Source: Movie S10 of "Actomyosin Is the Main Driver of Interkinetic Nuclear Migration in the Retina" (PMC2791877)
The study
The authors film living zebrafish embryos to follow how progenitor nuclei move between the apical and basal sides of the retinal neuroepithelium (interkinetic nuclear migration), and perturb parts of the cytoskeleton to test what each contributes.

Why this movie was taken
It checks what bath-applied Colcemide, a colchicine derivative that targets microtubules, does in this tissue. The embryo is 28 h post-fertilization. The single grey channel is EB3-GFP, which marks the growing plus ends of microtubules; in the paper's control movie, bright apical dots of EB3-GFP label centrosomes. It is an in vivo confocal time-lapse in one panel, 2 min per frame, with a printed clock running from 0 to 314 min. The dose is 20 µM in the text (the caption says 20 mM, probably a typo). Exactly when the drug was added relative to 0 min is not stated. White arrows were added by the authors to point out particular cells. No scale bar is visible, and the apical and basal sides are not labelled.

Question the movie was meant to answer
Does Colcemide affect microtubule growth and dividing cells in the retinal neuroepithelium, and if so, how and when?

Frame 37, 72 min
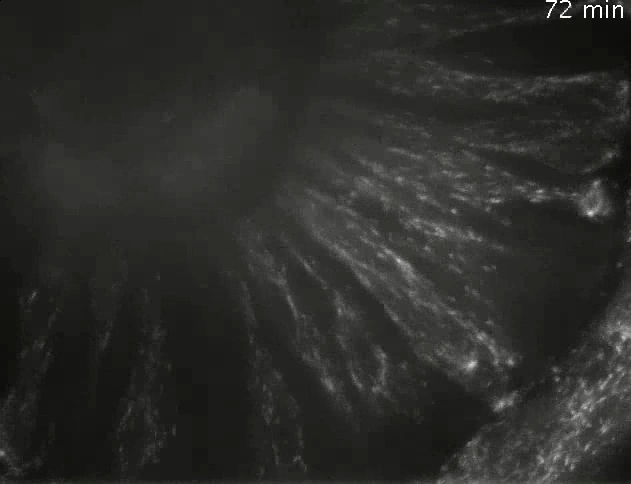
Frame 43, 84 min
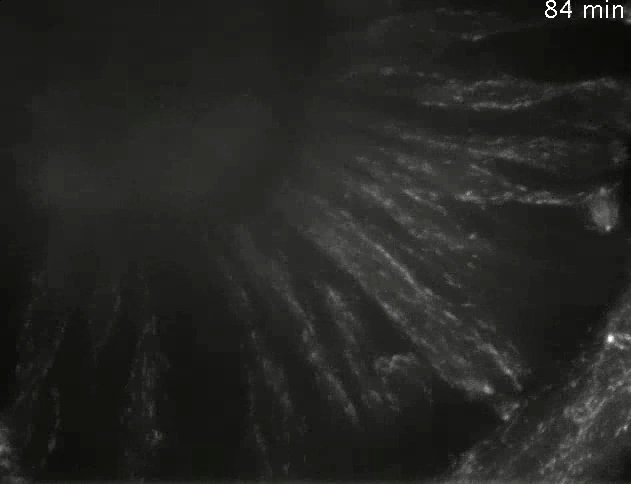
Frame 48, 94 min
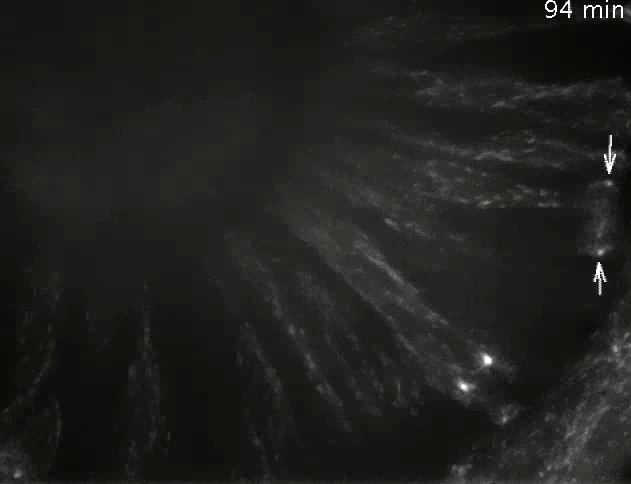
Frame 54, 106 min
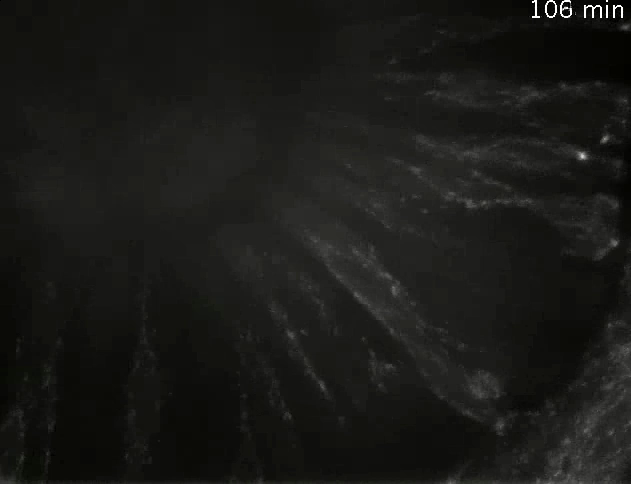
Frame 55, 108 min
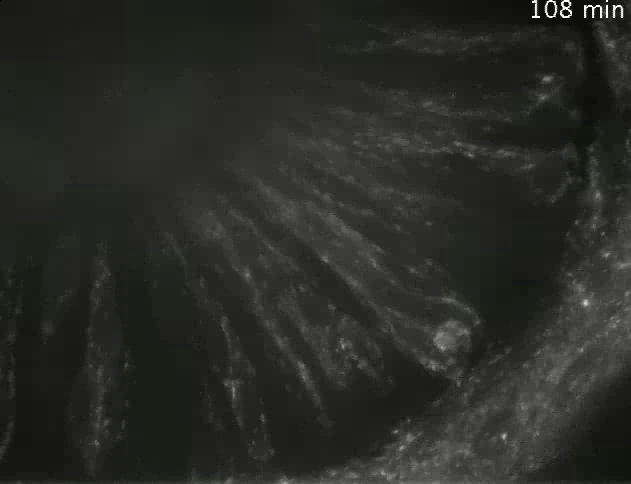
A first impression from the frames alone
The later a cell enters mitosis, the worse its spindle looks, as if each cell samples a different point on a rising dose curve. Seen: a cell rounding near 70 min builds a bipolar spindle and separates its poles by 88-94 min. One rounding near 110 min stays round for about 40 min without resolved poles. One rounding near 154 min holds a short two-pole form until about 188 min, then becomes a ring. The last, compact near 174 min, is star-like by 178 min and a small ring by about 188 min, with no lasting two-pole stage. Established: Colcemide lowers assembly in a dose-dependent way, and spindle dynamics can fail before all polymer is lost. Inference: spindle length and bipolarity may fail in graded thresholds (slow anaphase, short spindle, no bipolarity) while the cue to enter mitosis survives all of them. With one cell per step, tilt and depth could produce the same ranking.

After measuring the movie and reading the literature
Late-dividing retinal cells stall under Colcemide
In one fish retina given a microtubule drug, the four cells seen to start division by about 96 minutes finished on time, the next was delayed, and the last two were never seen to finish and had closer-set spindle poles than the one early cell that could be measured.

The tests that would settle this cannot be run here: no untreated sibling movie of this length, no addition time, no drug readout, no 3D. The cause and any dose relation therefore remain inference.

Dividing cells need a microtubule spindle that holds two poles apart, and a checkpoint delays exit until chromosomes attach (established). The reader saw four cells dividing later and later under Colcemide with worse and worse spindles, and proposed successive thresholds.

I followed seven mitoses in this one embryo. Four of four with a visible start up to 96 min finished within about 24 min, close to the published 28.5-min control mean. One starting near 110 took about 40 min; whether it divided or slipped is unclear. Two of two starting after 150 min were never seen to exit, although G was lost at about 248. That is a change from timely exit to stalling, with a single intermediate.

The finer ladder does not hold. C was not slow. D, which the reader missed, was at least as quick as C. E's round, pole-less form also occurred in U, which finished on time. F, entering later than E, had clearer poles.

Pole spacing gives limited support for shorter late spindles: median 37 px in C, 21.6 in F and 13.3 in G, but only three of seven cells could be measured and only one is early. Prophase spacing was not obviously reduced late (B 27, D 35, F 25, G 24 px). So these two late cells could separate centrosomes but held their poles close afterwards. Tilt is not excluded.

Several measurements oppose a simple dose curve. F's spacing did not fall between 154 and 192 min; it was smallest at the start. F and G differed, about 23 against 13 px, at the same clock time, so current drug level alone cannot explain it. Both became rounder, but healthy spindles are equally round by that score. Half-radius did not separate early from late cells. Comet texture fell, but gain jumps prevent using it as dose.

None of four other movies combines drug and spindle marker. The paper already reports division at 68-94 min, failure from 160 min and arrest after 120 min or longer. Graded outcomes with dose are known in cultured cells. What is left is a small census, one delayed cell, and a hint that prophase centrosome separation tolerates the drug better than the spindle does. A fair test would image centrosomes, EB3 and chromosomes in 3D after timed addition, with fixed low doses and untreated siblings.

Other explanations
1. Abrupt switch between ~115 and ~150 min, two outcomes only. For: 6 of 7 cells fall into them. Against: E (1 of 7) and the F-G spacing difference. ~0.4.

2. Tilt and depth produce the morphology ranking. For: U looks unresolved yet exits on time; only C represents long early spindles; refocus at frames 54/55. Against: tilt cannot give the durations, and F stayed short while its axis turned in plane. Arrest, <0.05; morphology ranking, ~0.55.

3. Bleaching or phototoxicity. For: strong dimming, no untreated long EB3 movie. Against: paper reports M-phase arrest in other Colcemide embryos with a nuclear marker; prophase spots still bright at 168-172 min. ~0.05.

4. Time in arrest, not more drug, causes the late ring or star of F. For: F changes over hours, and its pole spacing does not fall early. Against: G rounds within ~20 min and F within ~40, but by an aspect measure that is not specific. ~0.45 for F's late form; compatible with the main explanation.

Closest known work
PMC2791877 (opened; nearest): same movie; early division and late lasting failure in two pointed-out cells. Left as new: a 7-cell census with durations, one ~40-min intermediate, and pole spacing in a few cells.

PMC9520339 (opened, passages): cultured cells go from normal division (up to dose T1) through abnormal outcomes to arrest (T2), nocodazole included. Same series; differs in fixed doses and cell lines.

PMC8657032 (opened, passages): low-dose nocodazole reduces spindle microtubule turnover and delays division. Differs: cell line, fixed dose.

PMC3814721 (opened, passages): zebrafish retina, control division 28.5 min; delay or arrest on loss of spindle-pole proteins. Differs: genetic.

PMC2946930 (title/abstract only): checkpoint delay and slippage under microtubule drugs.

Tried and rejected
Spindle area: D and F mislocated. Half-radius and a check peak spacing: no separation of early and late cells. Aspect ratio: falls in F and G but on-time spindles are equally round. Comet SD/mean as a dose scale: gain jumps and arrows. Slow anaphase in C: rejected against U and B. My earlier claim that all mitotic cells follow the current drug level together: withdrawn, because F and G differ in pole spacing at the same clock time and F's spacing does not fall. Searches found no live spindle-length series under rising drug in this tissue, within open titles and abstracts only.

